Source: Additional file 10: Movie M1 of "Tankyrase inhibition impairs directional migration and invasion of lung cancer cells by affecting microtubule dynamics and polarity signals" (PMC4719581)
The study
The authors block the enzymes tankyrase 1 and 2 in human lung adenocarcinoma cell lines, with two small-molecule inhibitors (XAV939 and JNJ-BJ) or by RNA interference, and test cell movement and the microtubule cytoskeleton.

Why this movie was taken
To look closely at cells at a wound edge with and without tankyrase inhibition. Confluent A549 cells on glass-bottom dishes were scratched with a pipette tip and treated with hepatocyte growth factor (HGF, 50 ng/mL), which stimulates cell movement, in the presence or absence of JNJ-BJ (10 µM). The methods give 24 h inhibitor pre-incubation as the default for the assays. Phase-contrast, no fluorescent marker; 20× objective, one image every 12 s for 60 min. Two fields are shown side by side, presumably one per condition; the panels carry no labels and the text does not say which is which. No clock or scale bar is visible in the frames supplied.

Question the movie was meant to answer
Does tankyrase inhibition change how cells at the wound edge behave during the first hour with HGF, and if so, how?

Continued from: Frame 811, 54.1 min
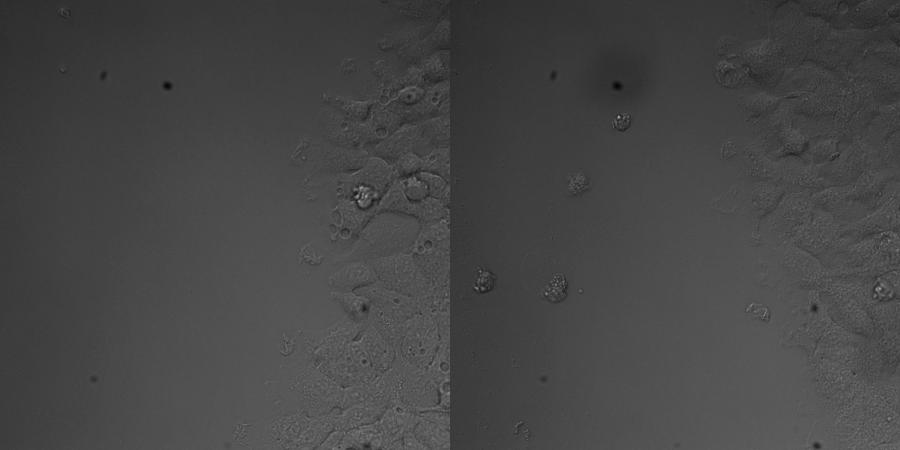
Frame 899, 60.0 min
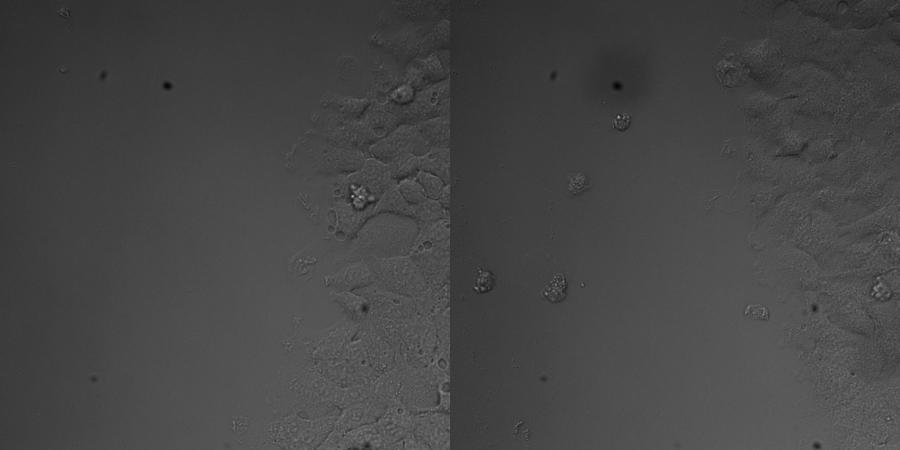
Edge cells in both sheets are still protruding at the hour, with folds forming and collapsing faster than the fronts move. On the left, the broad fold patch below the lodged body collapses into a narrow bar by about 57 min. A thin margin then spreads around it by 59.5 min, for a net gain of only about a third of a rounded-cell diameter. This fits actin assembly restarting where membrane had folded back. The next margin up smooths into a thin arc slightly farther out.

The outer large ring narrows further into a slim oval, while the round vacuole beside it keeps its size and the newer small one rounds up and darkens, so tilt or focus is less likely; the outer one is probably a vacuole losing fluid or being squeezed. Deeper in the sheet, one raised cell loses its relief, and another nearer the edge rounds up.

On the right, the foremost thin fold near the paired cells moves outward by only about a third of a diameter, mostly by 57 min, and then holds, so both fronts are slow in these last minutes. Tankyrase inhibition, whichever side was treated, evidently does not abolish protrusion; subtler effects cannot be judged without panel labels.

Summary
Wound-edge cells push actin-rich lamellipodia over the glass, and adhesion decides whether each protrusion becomes lasting ground or folds back. From other work, HGF drives this through MET, Rac and Arp2/3. For the first 3.3 min neither sheet advanced; some edge cells rounded up and drew back, those behind the right-hand taut border by about a quarter of a rounded-cell diameter. By 3.5 min both fields had jumped, by different amounts, and loose cells were swept about, consistent with a medium or HGF addition to handled dishes. Any pause in recording would make times across the jump uncertain. From about 4–5 min the left edge protruded along much of its length. The right edge produced a local lobe and frills while its taut border still retreated, and its average front moved little until after 10 min. Large vacuoles, probably macropinosomes, formed on the left from about 28 min and persisted. The kymograph crosses the lodged body, which left the line around 25–29 min as it moved outward, probably on an advancing cell. Between 8.7 and 60 min the average front gained about 1.8 rounded-cell diameters on the left and 1.5–1.7 on the right, unevenly from cell to cell.

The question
This movie answers partly at best. If one panel is treated, JNJ-BJ did not abolish the first-hour response: both sheets protruded and, from 8.7 to 60 min, advanced by similar amounts. Two candidate differences remain. The left front started earlier, gaining about two thirds of a rounded-cell diameter by 13.5 min against about a fifth on the right. Left-hand cells also showed more large vacuoles (28–60 min). Their ruffles looked thicker too, but the left sheet has more contrast throughout, and scaled to that contrast the two fronts fluctuate about equally, so this is weak evidence. Which side received the inhibitor cannot be said. The starting edges, focus and loose cells also differed, and there is one field each. Whether tankyrase inhibition alters response time, directional persistence or microtubules needs identified panels, replicate fields and tracked margins.

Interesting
1. Edge cells switched from drawing back to protruding within a minute or two of the disturbance, widely on the left and locally on the right. This could be fast HGF signalling, but flow alone might contribute. I am confident of the sequence, not the cause. Adding HGF-free medium, or HGF with a MET inhibitor, would separate them.

2. Left-hand edge cells formed large vacuoles by more than one route. Small vesicles gave way to one oval vacuole (24–28.5 min); a looped ruffle closed into a ring (29.9–31.3 min) that shrank away by 39 min while a separate vesicle behind it enlarged; and the oval later narrowed. Fusion of macropinosomes would explain this, and early macropinosomes are known to fuse (PMC4179697). I am fairly sure the lasting ones are closed, less sure of their origin. Fluorescent 70 kDa dextran uptake, with and without the macropinocytosis inhibitor EIPA, in treated and untreated cells would test this.

3. The right-hand sheet's taut border first retreated (0–7.2 min), sprouted frills (7.2–13.5 min), then largely gave way to lamellae (23.3–33.3 min). A contractile actin cable may be giving way to Rac-driven protrusion. The movement is measured; the cable is a guess. Imaging actin and myosin II live, with a ROCK inhibitor before HGF, would show whether tension delays protrusion.

